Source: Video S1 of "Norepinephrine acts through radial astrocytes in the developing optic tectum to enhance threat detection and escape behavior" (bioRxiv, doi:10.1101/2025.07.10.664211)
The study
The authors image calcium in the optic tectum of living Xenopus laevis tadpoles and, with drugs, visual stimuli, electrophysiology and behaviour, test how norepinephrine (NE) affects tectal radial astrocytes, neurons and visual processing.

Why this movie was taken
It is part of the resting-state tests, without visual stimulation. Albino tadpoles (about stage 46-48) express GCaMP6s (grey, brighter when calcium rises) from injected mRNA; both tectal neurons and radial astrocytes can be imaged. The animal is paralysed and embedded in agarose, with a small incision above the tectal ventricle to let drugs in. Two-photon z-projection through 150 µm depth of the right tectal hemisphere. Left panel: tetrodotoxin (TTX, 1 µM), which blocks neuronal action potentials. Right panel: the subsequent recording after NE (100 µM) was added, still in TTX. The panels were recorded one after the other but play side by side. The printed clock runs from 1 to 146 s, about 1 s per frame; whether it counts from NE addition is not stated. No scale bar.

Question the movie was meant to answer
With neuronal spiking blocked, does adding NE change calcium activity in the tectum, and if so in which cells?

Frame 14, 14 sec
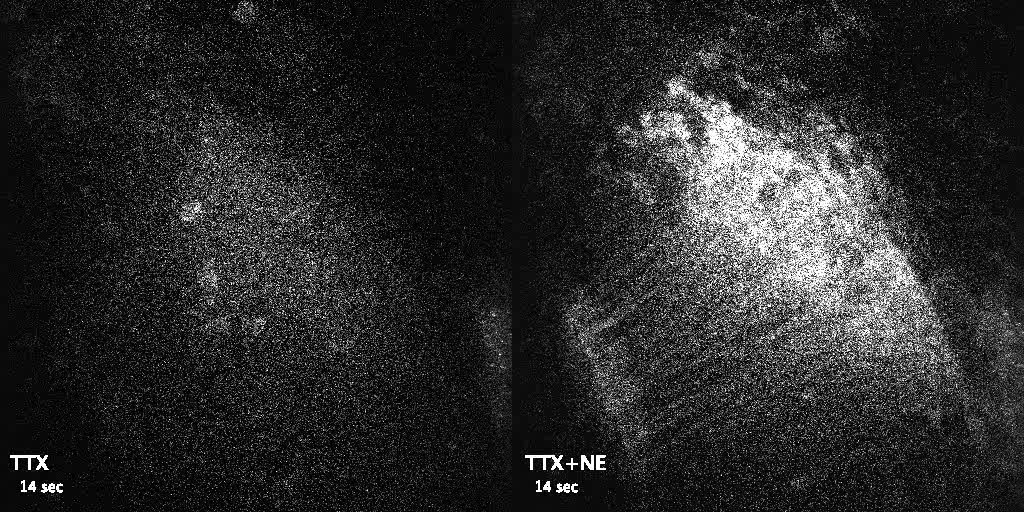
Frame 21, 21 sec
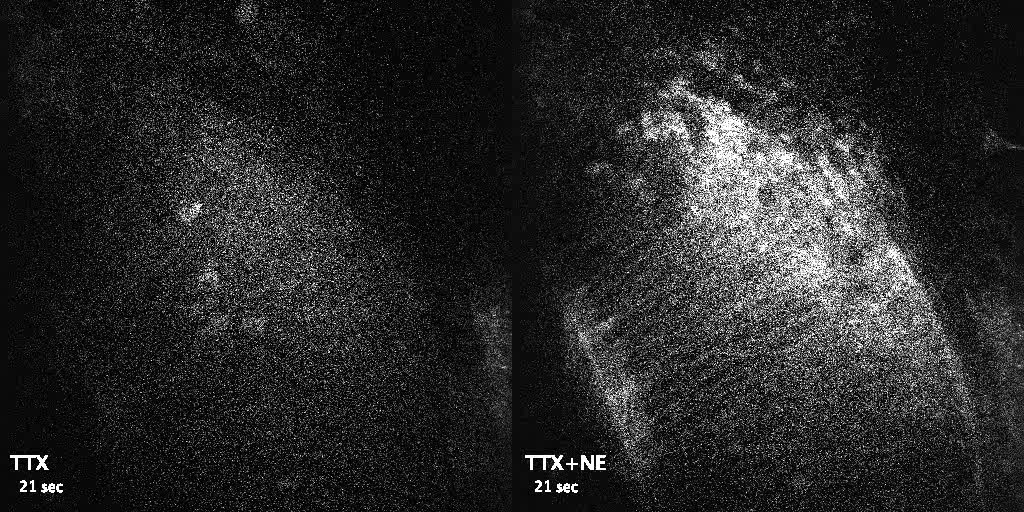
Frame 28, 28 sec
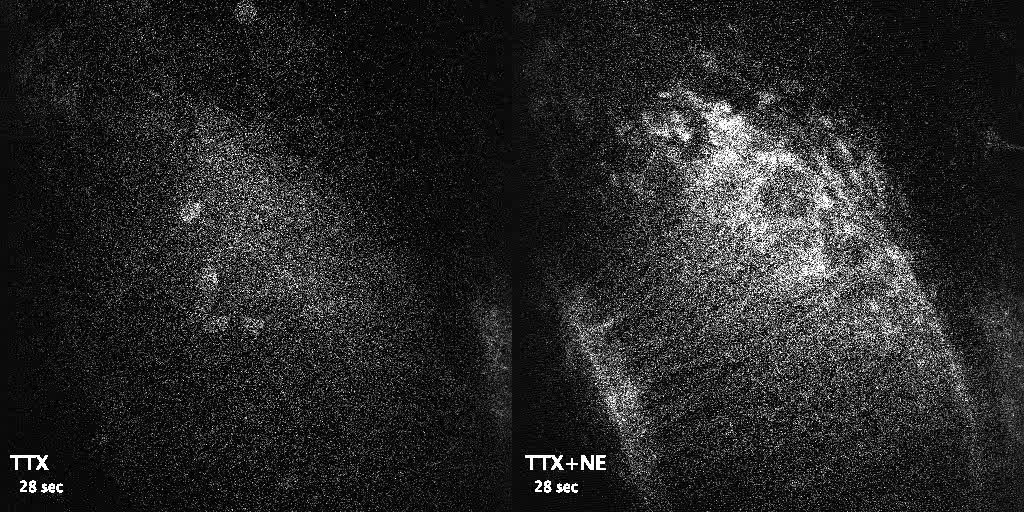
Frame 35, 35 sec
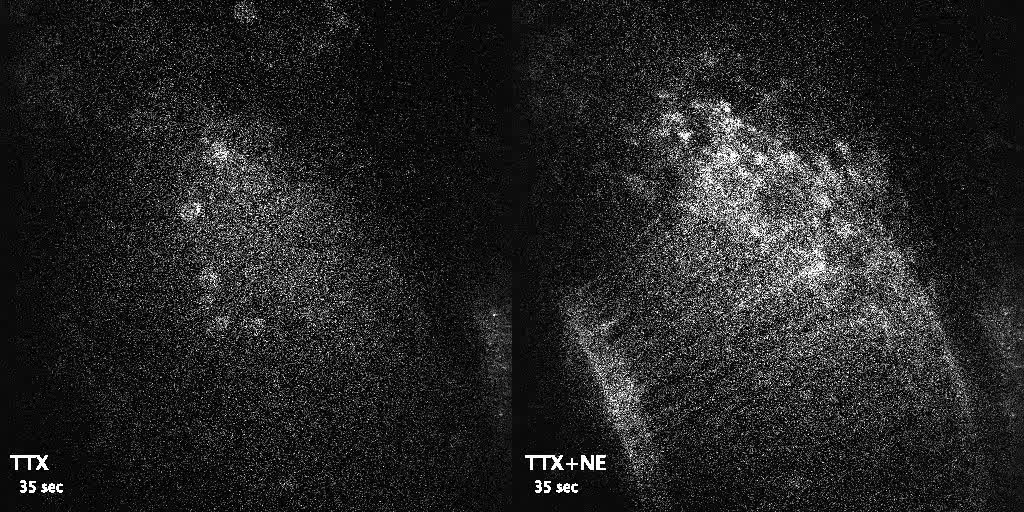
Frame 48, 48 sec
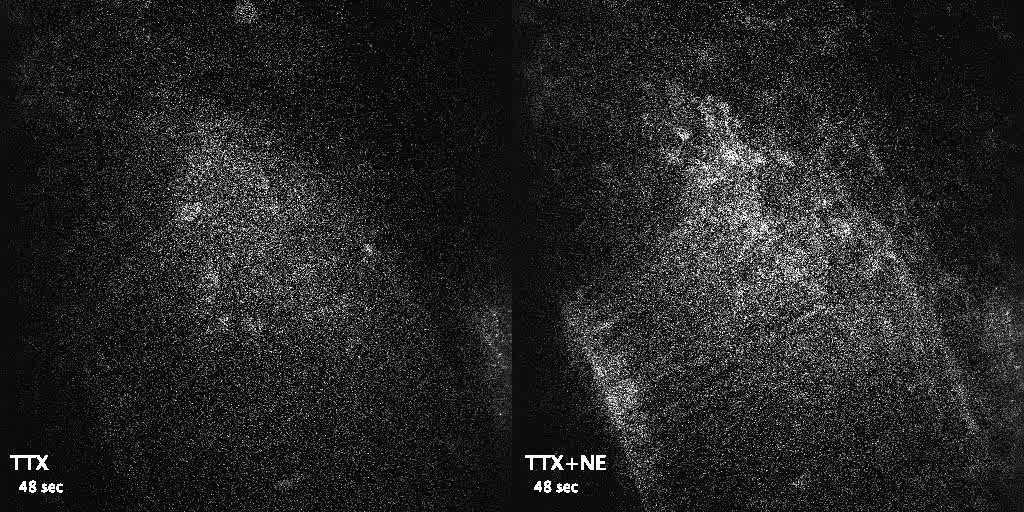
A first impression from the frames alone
One deep-neuropil site repeatedly reactivates, sometimes shrinking to a compact spot. Seen: a bright clump at what looks like the same place stands out around 13-35 s, is weaker and broader near 48-54 s, builds from 75-83 s, contracts to a compact spot at 95-100 s, returns near 111-112 s, and reappears at 137-146 s, first as a spot, then a patch, then a spot again. My earlier notes treated the late patch as being elsewhere; side by side, the positions nearly coincide. Inference: this may be a fixed pacemaker-like microdomain with a low IP3 threshold, dense stores or a thick branch point, under sustained receptor drive, rather than randomly scattered release. A neuronal neurite cluster or local synaptic site is an alternative.

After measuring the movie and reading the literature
One "reactivating" spot is two neighbouring spots
A calcium spot that seemed to switch on again and again in a tadpole's brain after norepinephrine is really two neighbouring spots about 14 micrometres apart, with overlapping but different active periods, and many other spots in the same recording also switch on more than once.

What could not be tested comes first. Nothing here labels single cells, resolves depth or blocks calcium stores, so neither the cell type nor a pacemaker mechanism can be established. Everything below on the pair rests on one movie of one animal.

The question was whether one place in the deep tectal neuropil keeps reactivating after norepinephrine while spiking is blocked. The brightness is real: after drift correction local contrast reaches about 65 grey levels, against noise near 2 in the TTX panel. But the one reported site splits into two compact spots. A is on at 9-47 and 83-114 s. B, about 16 pixels (roughly 14 µm) away, is on at 2-38, 63-106, 125-130 and 134-146 s. A dip separates two peaks in 7 of 9 time windows, and in the other 2 only B is lit. Drift of one object cannot do that. The 75-83 s and final appearances belong to B, the compact spot at 95-100 s to A, and the 48-58 s patch to a third place. The apparent contraction is B and its surroundings dimming while A stays bright.

A does return to the same place, within 2 pixels, but only once. This is not unusual. Leaving out A and B, 60 of 105 puncta activate at least twice, falling to 26 of 105 under the strictest setting; the same places before NE give 1-5. A long silence and return like A's occurs in 27 of 105. In Video S2 recurrence is equally common before NE (94 of 164) and after (89 of 156).

The best reading is neighbouring radial-astrocyte parts, endfeet or thick process segments, flattened together by projection. Spot size and a streak towards the ventricle fit it; identity remains inferred. Evidence against full independence must be stated: raw brightness of A and B correlates at 0.53, the bouts overlap, and the time-shift null is too wide to decide. A also rises with a spot 70 pixels away (r = 0.87, null 95% 0.89). Neurites, or two branches of one astrocyte, remain possible.

The paper partly shows this. Fig. 1D contains the puncta and Fig. 1F repeated bouts in single radial astrocytes after NE; no fixed-site analysis was found in the passages read, and Fig. S1 is unrelated. Hotspots that persist under TTX are known in mouse cortical astrocytes (PMC4632942). What remains is a minor instance in another animal, and a correction of the headline claim.

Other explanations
1. One fixed pacemaker with a low IP3 threshold. For: A returns within about 2 px. Against: one return only, the late activity is B, and 27 of 105 other puncta show an A-like deep return. Threshold, stores and leading were not tested. About 0.05.

2. Drift of one structure. Against: registered, and both peaks visible at once in 7 of 9 windows. Below 0.02.

3. Neuronal neurites or a synaptic cluster. Against: spiking is blocked, and TTX-panel contrast here is only about 4-19. Not excluded without labelling. About 0.15.

4. Two branches or endfeet of one astrocyte. Fig. 1B shows a cell with several endfeet. Cannot be separated from two cells; about 0.2, and compatible with the main reading.

5. Focus change across projected depths. Could dim one spot; B is lit while A is dark 16 px away. Below 0.05 as the whole cause.

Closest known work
Nearest: PMC4632942 (opened at matching passages). Mouse visual-cortex astrocytes in vivo have calcium hotspots; under TTX spontaneous hotspots exceed scattered surrogates in 14 of 19 astrocytes, and hotspots concentrate in somata and endfeet. Same: local sites that reactivate without spiking. Different: mouse, sparsely labelled cells, no bath NE. Left as new: only an instance in tadpole tectum under NE plus TTX, with cells unidentified.

PMC8021869 (opened at matching passages): NE raises calcium in olfactory-bulb astrocytes in slices with blockers including TTX, mainly via PLC/IP3. Same: direct NE response. Different: slice; no recurrence by site in the passages read.

PMC5548361 (abstract only, not opened): Xenopus radial processes end in endfeet on the vascularised pia; anatomy only.

Benfey et al. 2021, cited by the source for endfoot imaging, was not found by search and not read.

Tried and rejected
Drift or splicing as the cause. A single trace fixed at A, quiet at 134-146 s, which exposed B. A vertical chain of puncta brightening with A: only 2 of 5 exceed the time-shift 95% level, narrowly (0.57 against 0.56; 0.81 against 0.78). NE-specific recurrence in Video S2: 89/156 against 94/164. The spatial re-use index (45-66% against 5-6% by chance) as evidence for NE-driven sites: the TTX panel scores 52-71%. My earlier wording that most puncta recur (threshold-dependent, 26-70 of 105) and that A and B are uncorrelated (inconclusive) is withdrawn. An earlier count of 88 of 156 is corrected to 89.

